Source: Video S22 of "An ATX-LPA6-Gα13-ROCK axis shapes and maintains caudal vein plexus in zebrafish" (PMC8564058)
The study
The authors use mutants and drugs in zebrafish embryos to test what autotaxin (ATX), the enzyme that makes the lipid LPA, and its receptors do in a network of veins in the tail, the caudal vein plexus, and how this relates to blood flow.

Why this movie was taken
Wild-type embryos were kept from 24 h post fertilization (hpf) for ten hours in 12 mM BDM, a drug known to lower heart rate. At about 34 hpf BDM was removed and the ATX inhibitor ONO-8430506 was added (100 µM is the stated in vivo dose). The movie was taken 2 h after BDM removal. It is a single-panel, microscopic view of one whole embryo from the side, with no fluorescent marker visible. No clock or scale bar is visible; frame interval and scale are not given.

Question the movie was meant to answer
What are the heartbeat and blood flow like in an embryo given the ATX inhibitor after BDM removal?

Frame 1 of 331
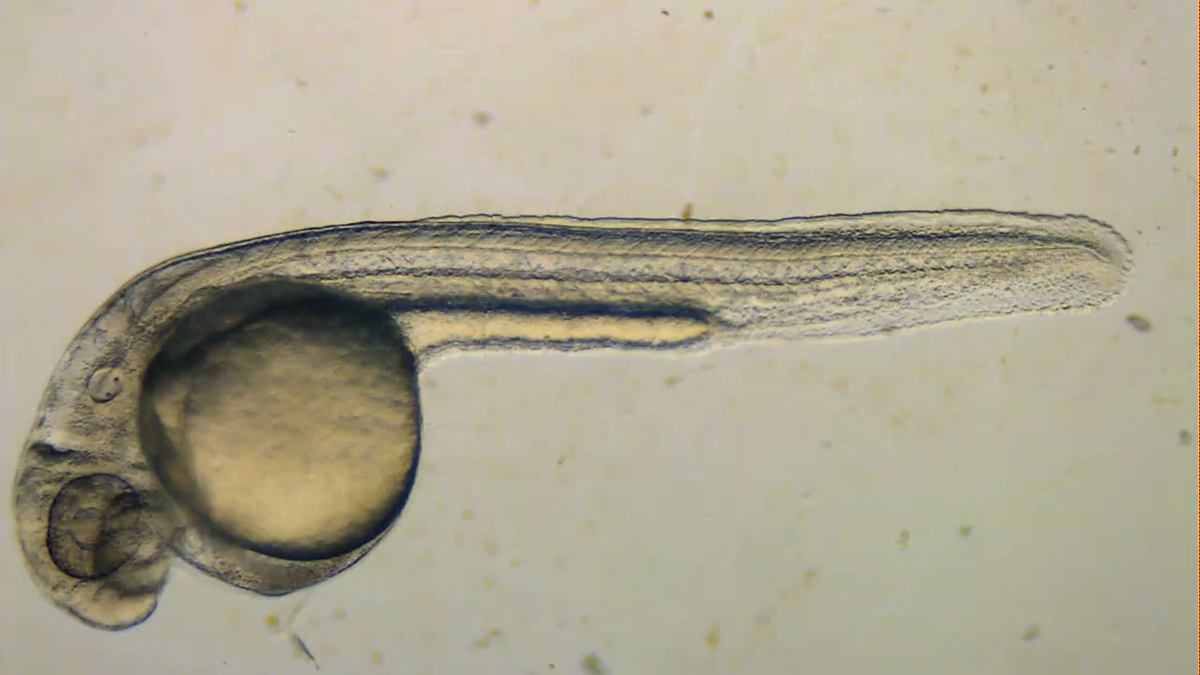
The system is the young circulation of a zebrafish embryo about 36 h old, 2 h after BDM was replaced with the ATX inhibitor. The heart, tucked between head and yolk, normally drives blood into the dorsal aorta. In the tail, blood turns back through the caudal vein plexus below the artery, runs forward in the cardinal veins and crosses the yolk in the common cardinal veins to reach the heart's inflow. BDM inhibits myosin ATPase, so it weakens heart contraction and, with it, flow. ATX makes LPA from lysophosphatidylcholine. The test is whether heartbeat and flow are present once BDM is gone while ATX is blocked; if so, a plexus defect under the inhibitor would be harder to blame on a stopped heart.

The embryo has kept its overall body plan: the eye, ear vesicle, notochord, somites and yolk extension are formed, the trunk is straight, and the tissue is translucent with no opaque, dying regions. Grainy material lies in the space beneath the yolk, probably blood cells in the venous return toward the heart, possibly pooled after ten hours of weak pumping. The eye has little pigment, through slowed development or pigment-blocking treatment. One still frame cannot show beating or flow, so both remain open.

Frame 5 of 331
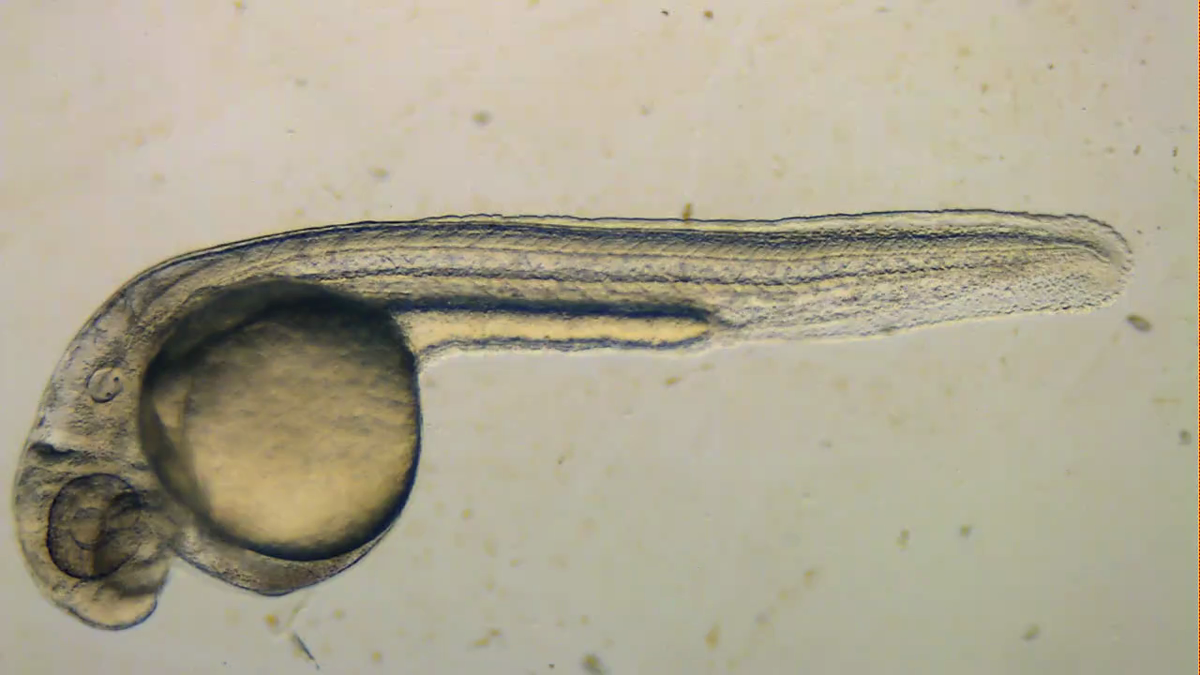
The circulation is already running. In the tail, blood cells are creeping back toward the head through the venous channel of the caudal plexus, below the notochord and just behind the yolk extension. Over these five frames they shift only slightly, but all the traceable ones go the same way, while the muscle beside them stays in place. That is the expected direction of venous return.

Between eye and yolk, the heart is partway through a beat: a dark patch there at frame 1, either chamber wall or blood inside it, has cleared by frame 5 while the surrounding medium keeps its brightness. Five frames cannot give a rate. Other work found about 94 beats per minute at 24 hpf and 142 at 48 hpf (PMC8589177), so a heart of this age could use many more frames than five for one cycle. The pericardial wall stays still, because the heart moves inside it.

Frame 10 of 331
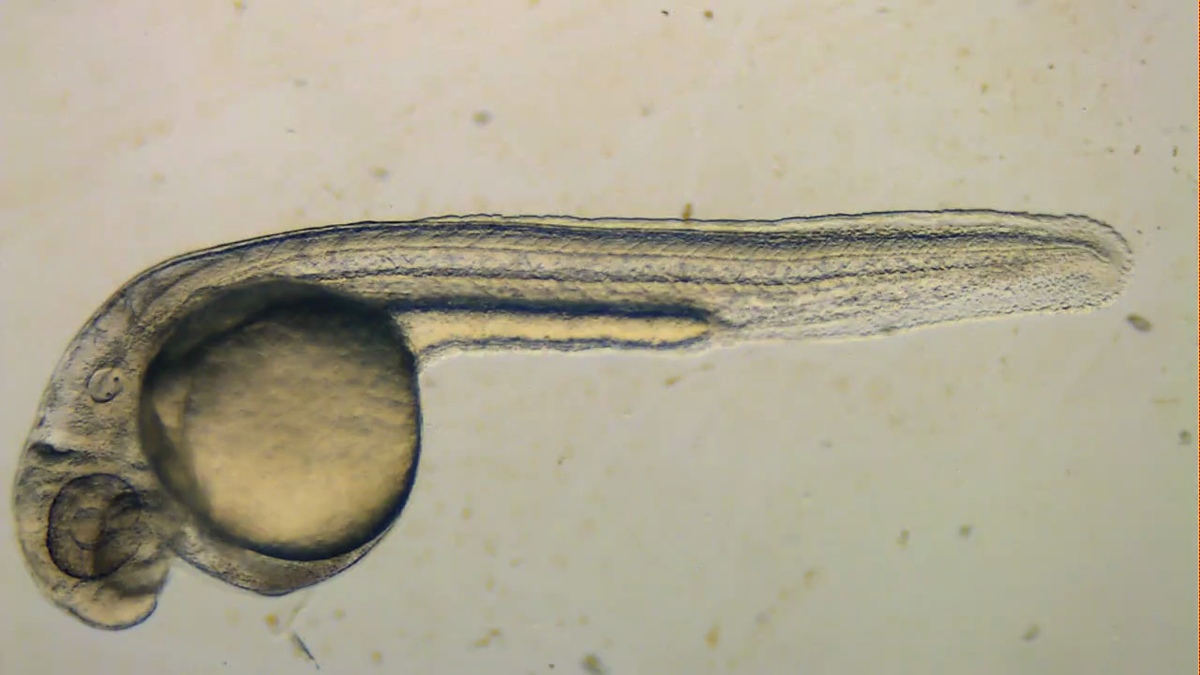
Venous blood keeps moving headward through the caudal plexus. Dark cells or small groups slide along one band below the notochord toward the yolk extension, and fixed tissue above the band does not move with them. BDM has therefore not left this embryo without circulation. Cells in the artery are fewer and fainter, and in so few frames I cannot follow one.

The heart stays in the clear part of its cycle, with the patch between eye and yolk at its palest. The trunk and tail muscles are still. Spontaneous coiling is normally rare by about 36 hpf, and the embryo may have been anaesthetised, so this stillness need not mean that BDM is still blocking skeletal muscle myosin. With the body at rest, the movement inside the vessels belongs to the circulation and not to a twitch.

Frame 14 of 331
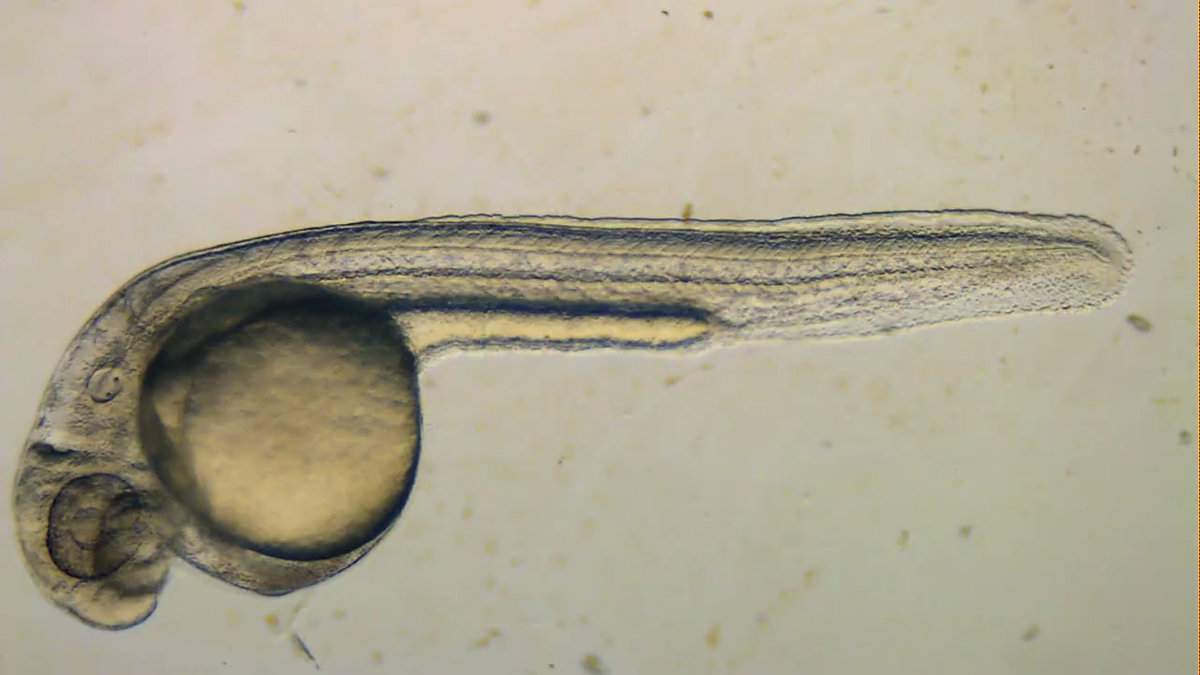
Blood continues to return through the tail. The texture changing just behind the yolk extension is a band of cells in the caudal venous channel, sliding headward toward the cardinal vein. Slight softening from video compression affects all the tissue, but only the vessel band has a consistent direction.

The heart is near the end of the pale part of its cycle: the patch between eye and yolk has begun to darken by frame 14. The pericardial wall keeps its outline and the trunk muscles stay at rest, as expected if contraction moves blood within a heart that beats inside a still sac. One full cycle has not yet been seen, so the rate is still unknown.

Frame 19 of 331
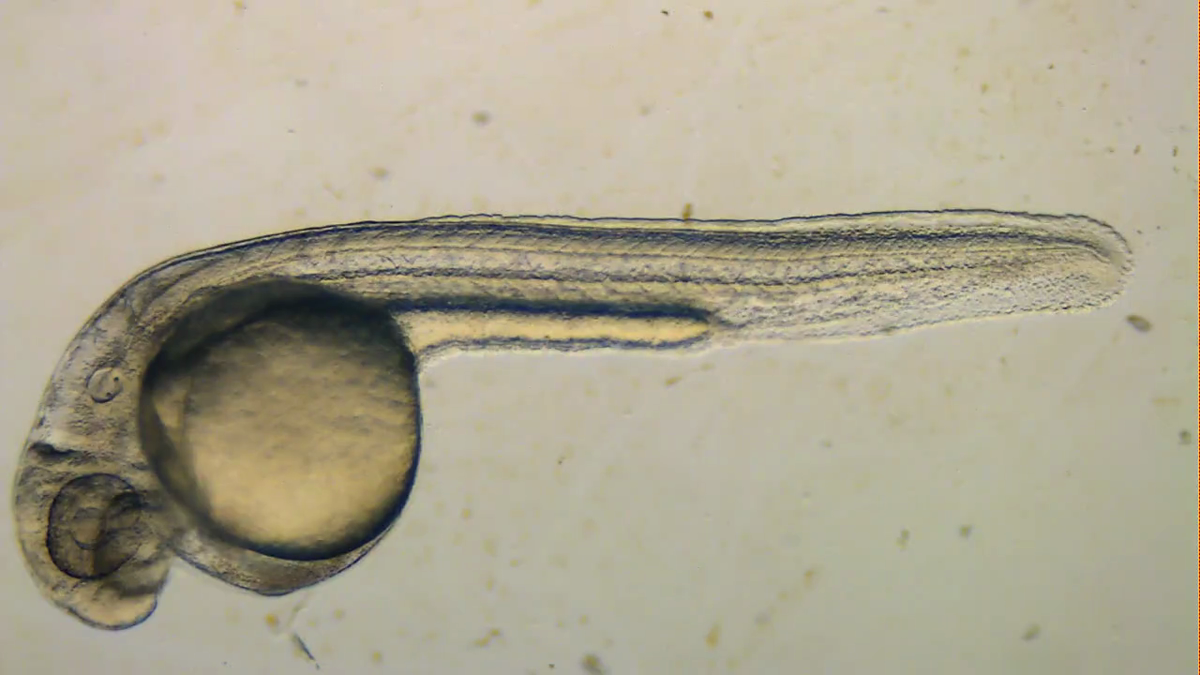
The heart completes its first full cycle in view. The tissue between eye and yolk darkens steadily and by frame 19 looks as it did at frame 1, so one beat takes about 18 frames. At 25–30 frames per second, if playback is real time, that would be roughly 80–100 beats per minute. The heart has thus resumed or kept a beat 2 h after BDM removal with ATX blocked.

Blood cells go on sliding headward in the caudal venous channel. Over the side of the yolk, which the common cardinal veins cross on their way to the heart, the mottled texture stays in place and no stream of cells can be seen. That pattern belongs to the yolk and its covering cells; blood must reach the heart by a part of the route that the dense yolk or the focus hides.

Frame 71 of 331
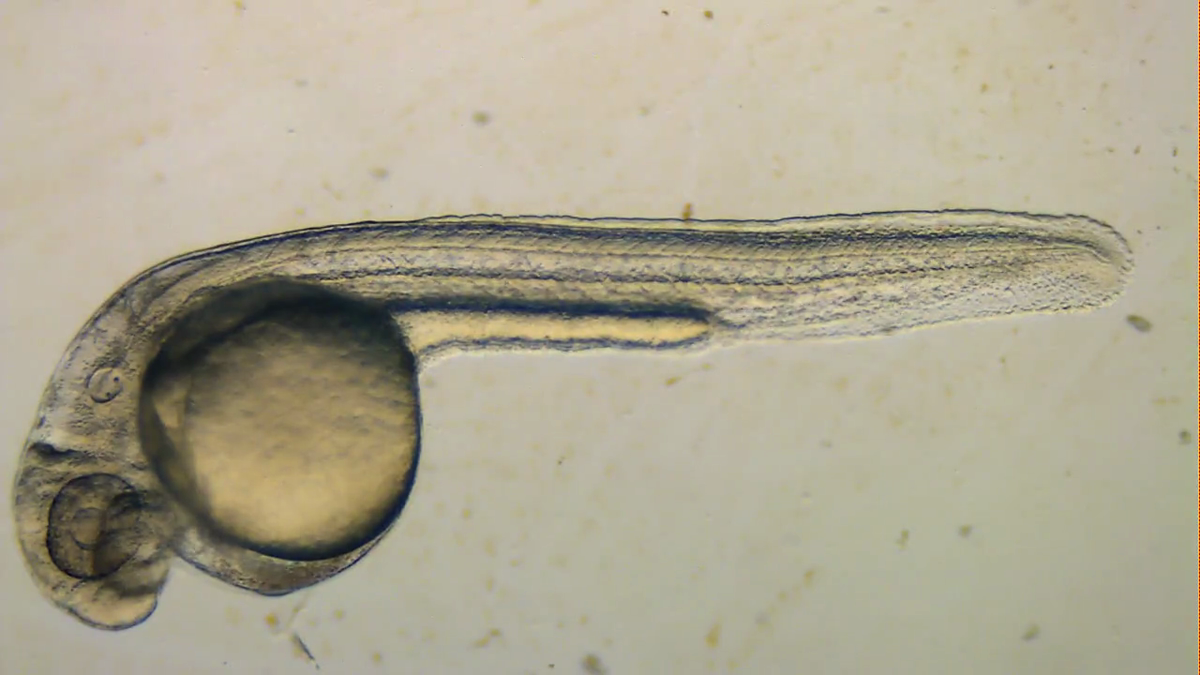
Blood is circulating in both directions along the trunk. In the posterior cardinal vein a dark group of cells travels headward over more than half the length of the yolk extension, covering about a fifth of that length per beat. In the dorsal aorta just above it, fainter cells move the opposite way, toward the tail, and advance in steps with pauses between them. In the caudal plexus the venous cells move headward more slowly than in the trunk, as expected where the same return flow spreads through a wider bed.

The heart beats at near frames 37 and 55 with the same spacing as before. At the front of the sac beneath the yolk, grainy cells rock slightly toward and away from the heart with each beat and creep toward it overall. The sac outline and the resting muscles do not change, so filling and emptying are in balance over these few beats.

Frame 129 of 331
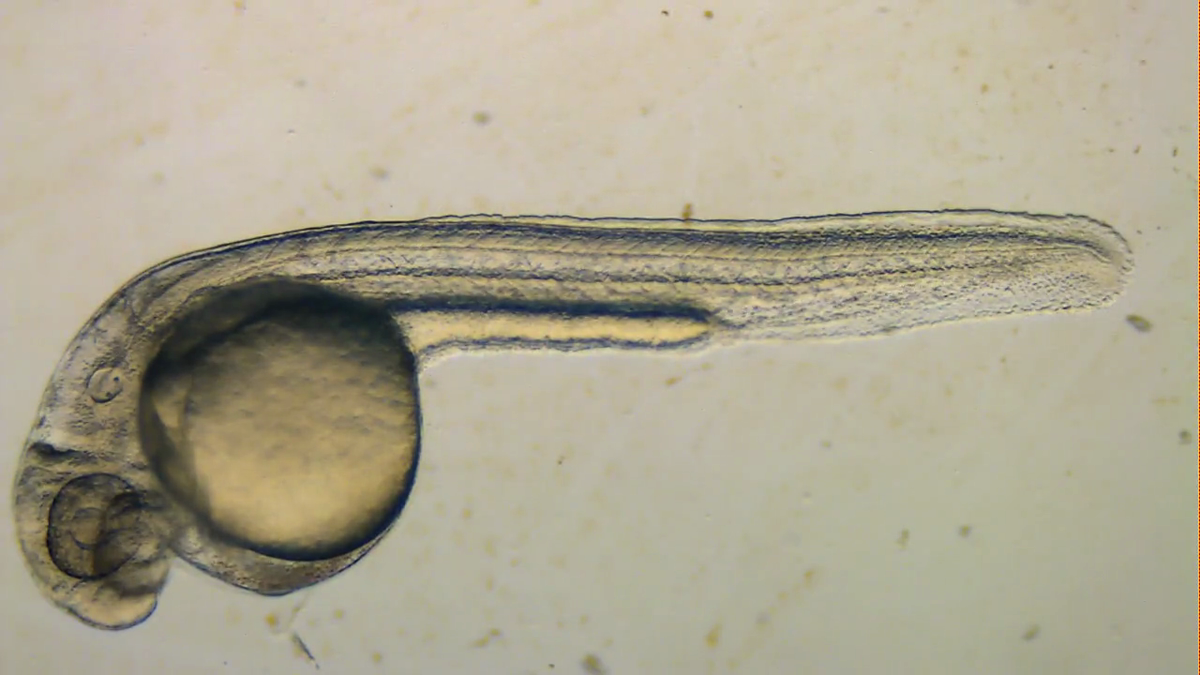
The loop keeps running steadily. In the dorsal aorta one group of cells runs tailward over about three quarters of the length of the yolk extension in just under two beats. In the posterior cardinal vein two other groups come back headward at a slower, more even pace. Four beats fall in this interval, at near frames 73, 91, 109 and 127, with none missed.

The mottling over the side of the yolk holds its pattern, so it is yolk and covering cells and not blood in the common cardinal vein. BDM inhibits muscle myosin only while it is bound, so a regular beat 2 h after its removal fits recovery; but the movie has no view of this heart under BDM, so how much it regained cannot be measured here. If playback is near real time, these frames span only seconds, too short to show any remodelling of the caudal vein plexus, which takes hours.

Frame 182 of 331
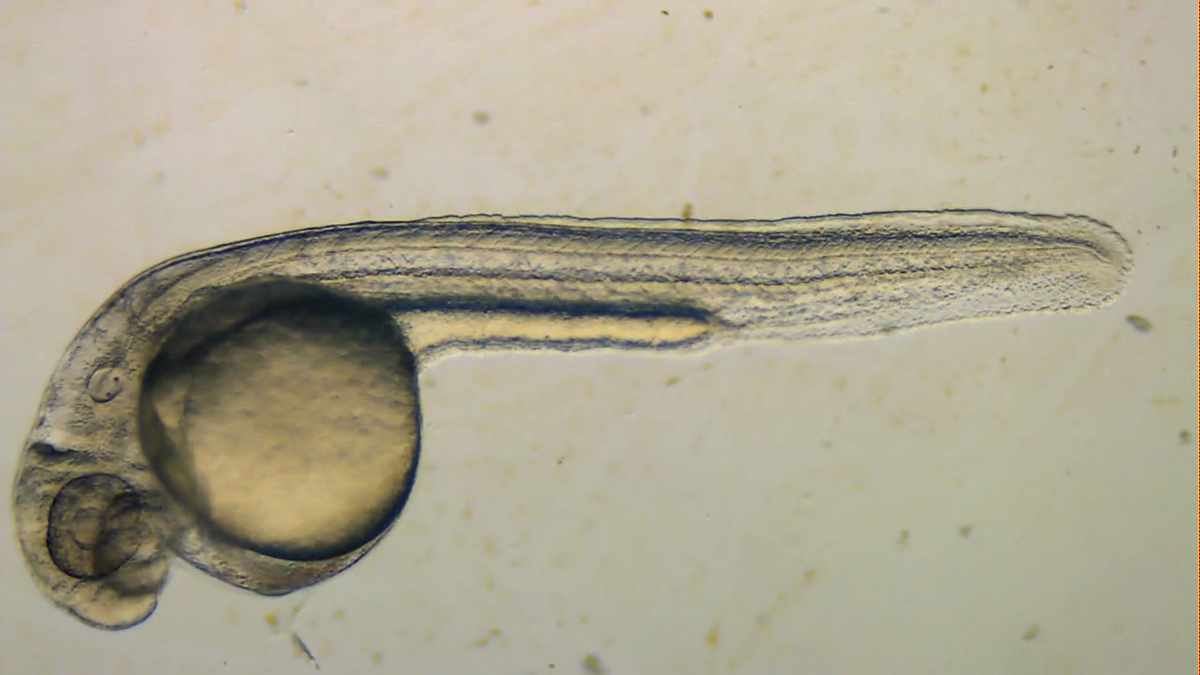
Cells continue out by the artery and back by the vein. A broad group in the dorsal aorta moves tailward along most of the yolk extension over about two and a half beats, and separate groups in the posterior cardinal vein move headward below it. The caudal venous channel stays crowded with cells moving toward the head. The heart beats three times, at near frames 145, 163 and 181.

The heart tissue lying against the yolk and the tissue nearer the pericardial wall do not change together within a beat. This is what two chambers contracting in turn would produce, though I cannot outline atrium and ventricle. The embryo's healthy look would not by itself have shown that blood was moving, because zebrafish embryos can survive several days without circulation (PMC7554775); the moving cells are what shows it. The sac volume is unchanged and there is no swelling around the heart.

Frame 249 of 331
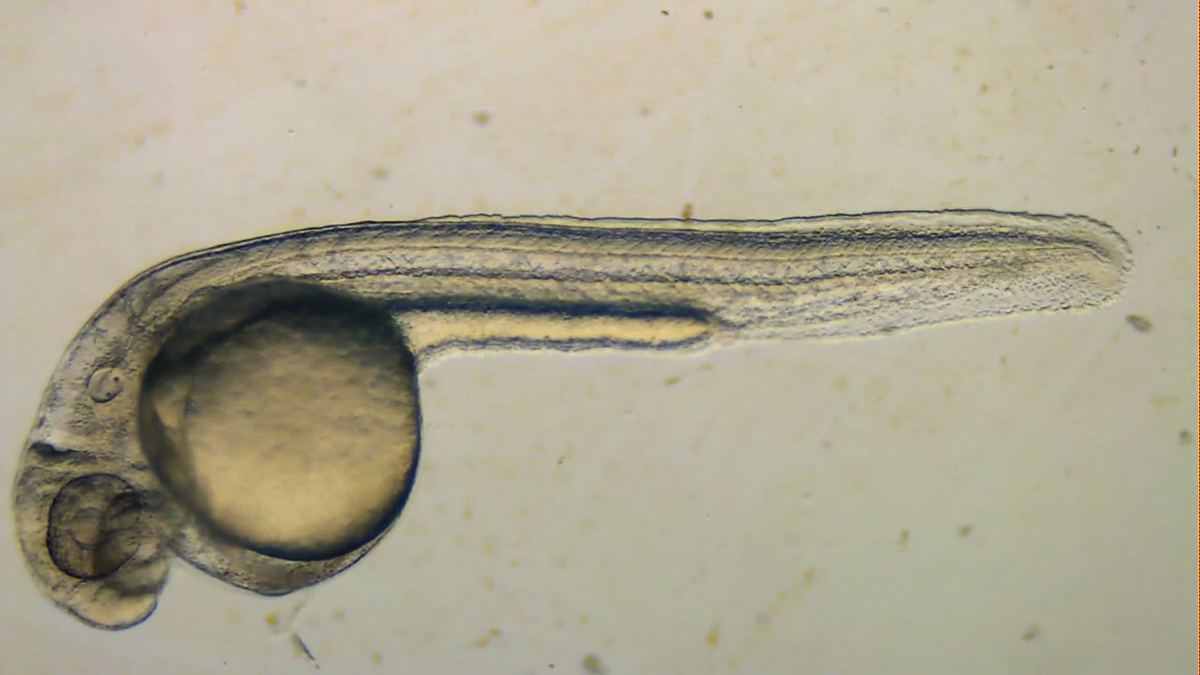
The heartbeat shows in the aorta as a pulse. A dense group of red cells enters the trunk aorta early in this interval and moves tailward in surges separated by near-stalls, taking until frame 249 to pass the yolk extension. Cells in the posterior cardinal vein drift back headward more smoothly, because the pulse is largely damped before blood reaches the veins. Three beats fall near frames 199, 217 and 235.

In the front of the sac under the yolk, next to the heart's inflow, dark specks are nudged toward the heart and partly back at each beat, with a slow net creep forward. They are probably blood cells lingering at the edge of the inflow, since cells in the trunk vein travel far faster. Specks farther back hardly move. The sac keeps its volume and the trunk and tail muscles stay at rest.

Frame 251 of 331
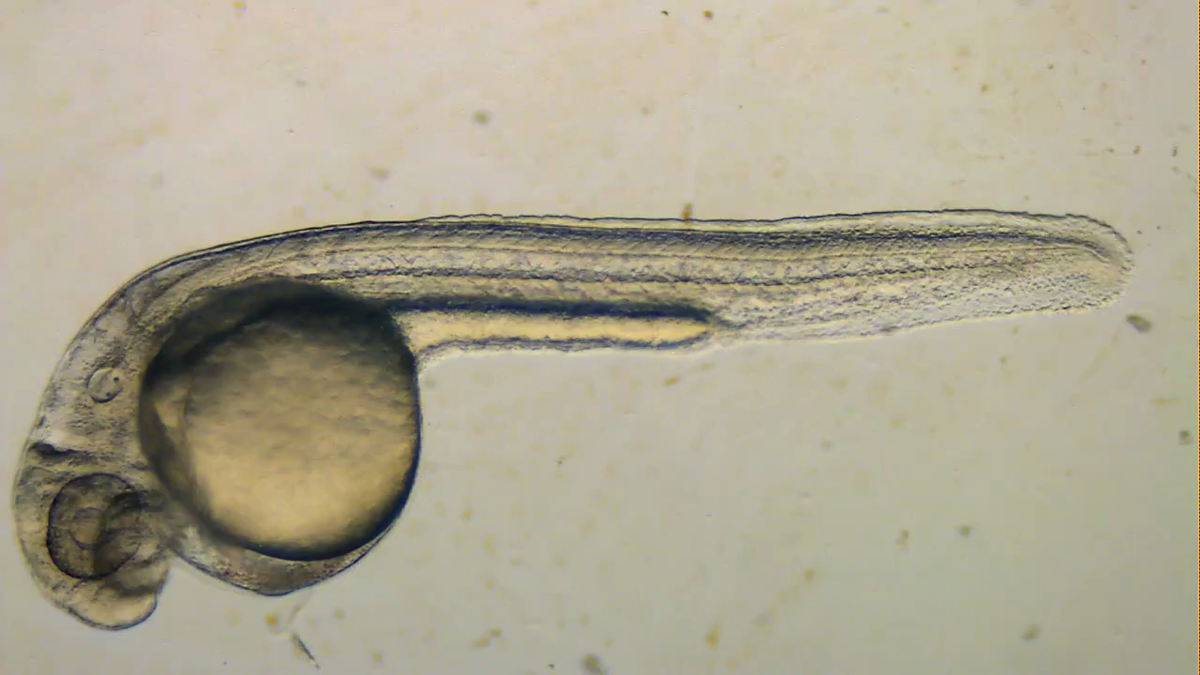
The heart is just starting its next beat: the patch between eye and yolk has only begun to darken by frame 251. Two frames are about a ninth of one beat, so blood should move very little, and I cannot separate its movement here from a sharpening of fine texture that affects muscle, yolk extension and empty medium alike. That sharpening is video compression refreshing, not blood entering the vessels.

The somite boundaries stay in register, so the muscles are still at rest. The lack of visible advance says nothing against the flow already seen in aorta and veins, since nothing in this interval suggests that it has stopped.

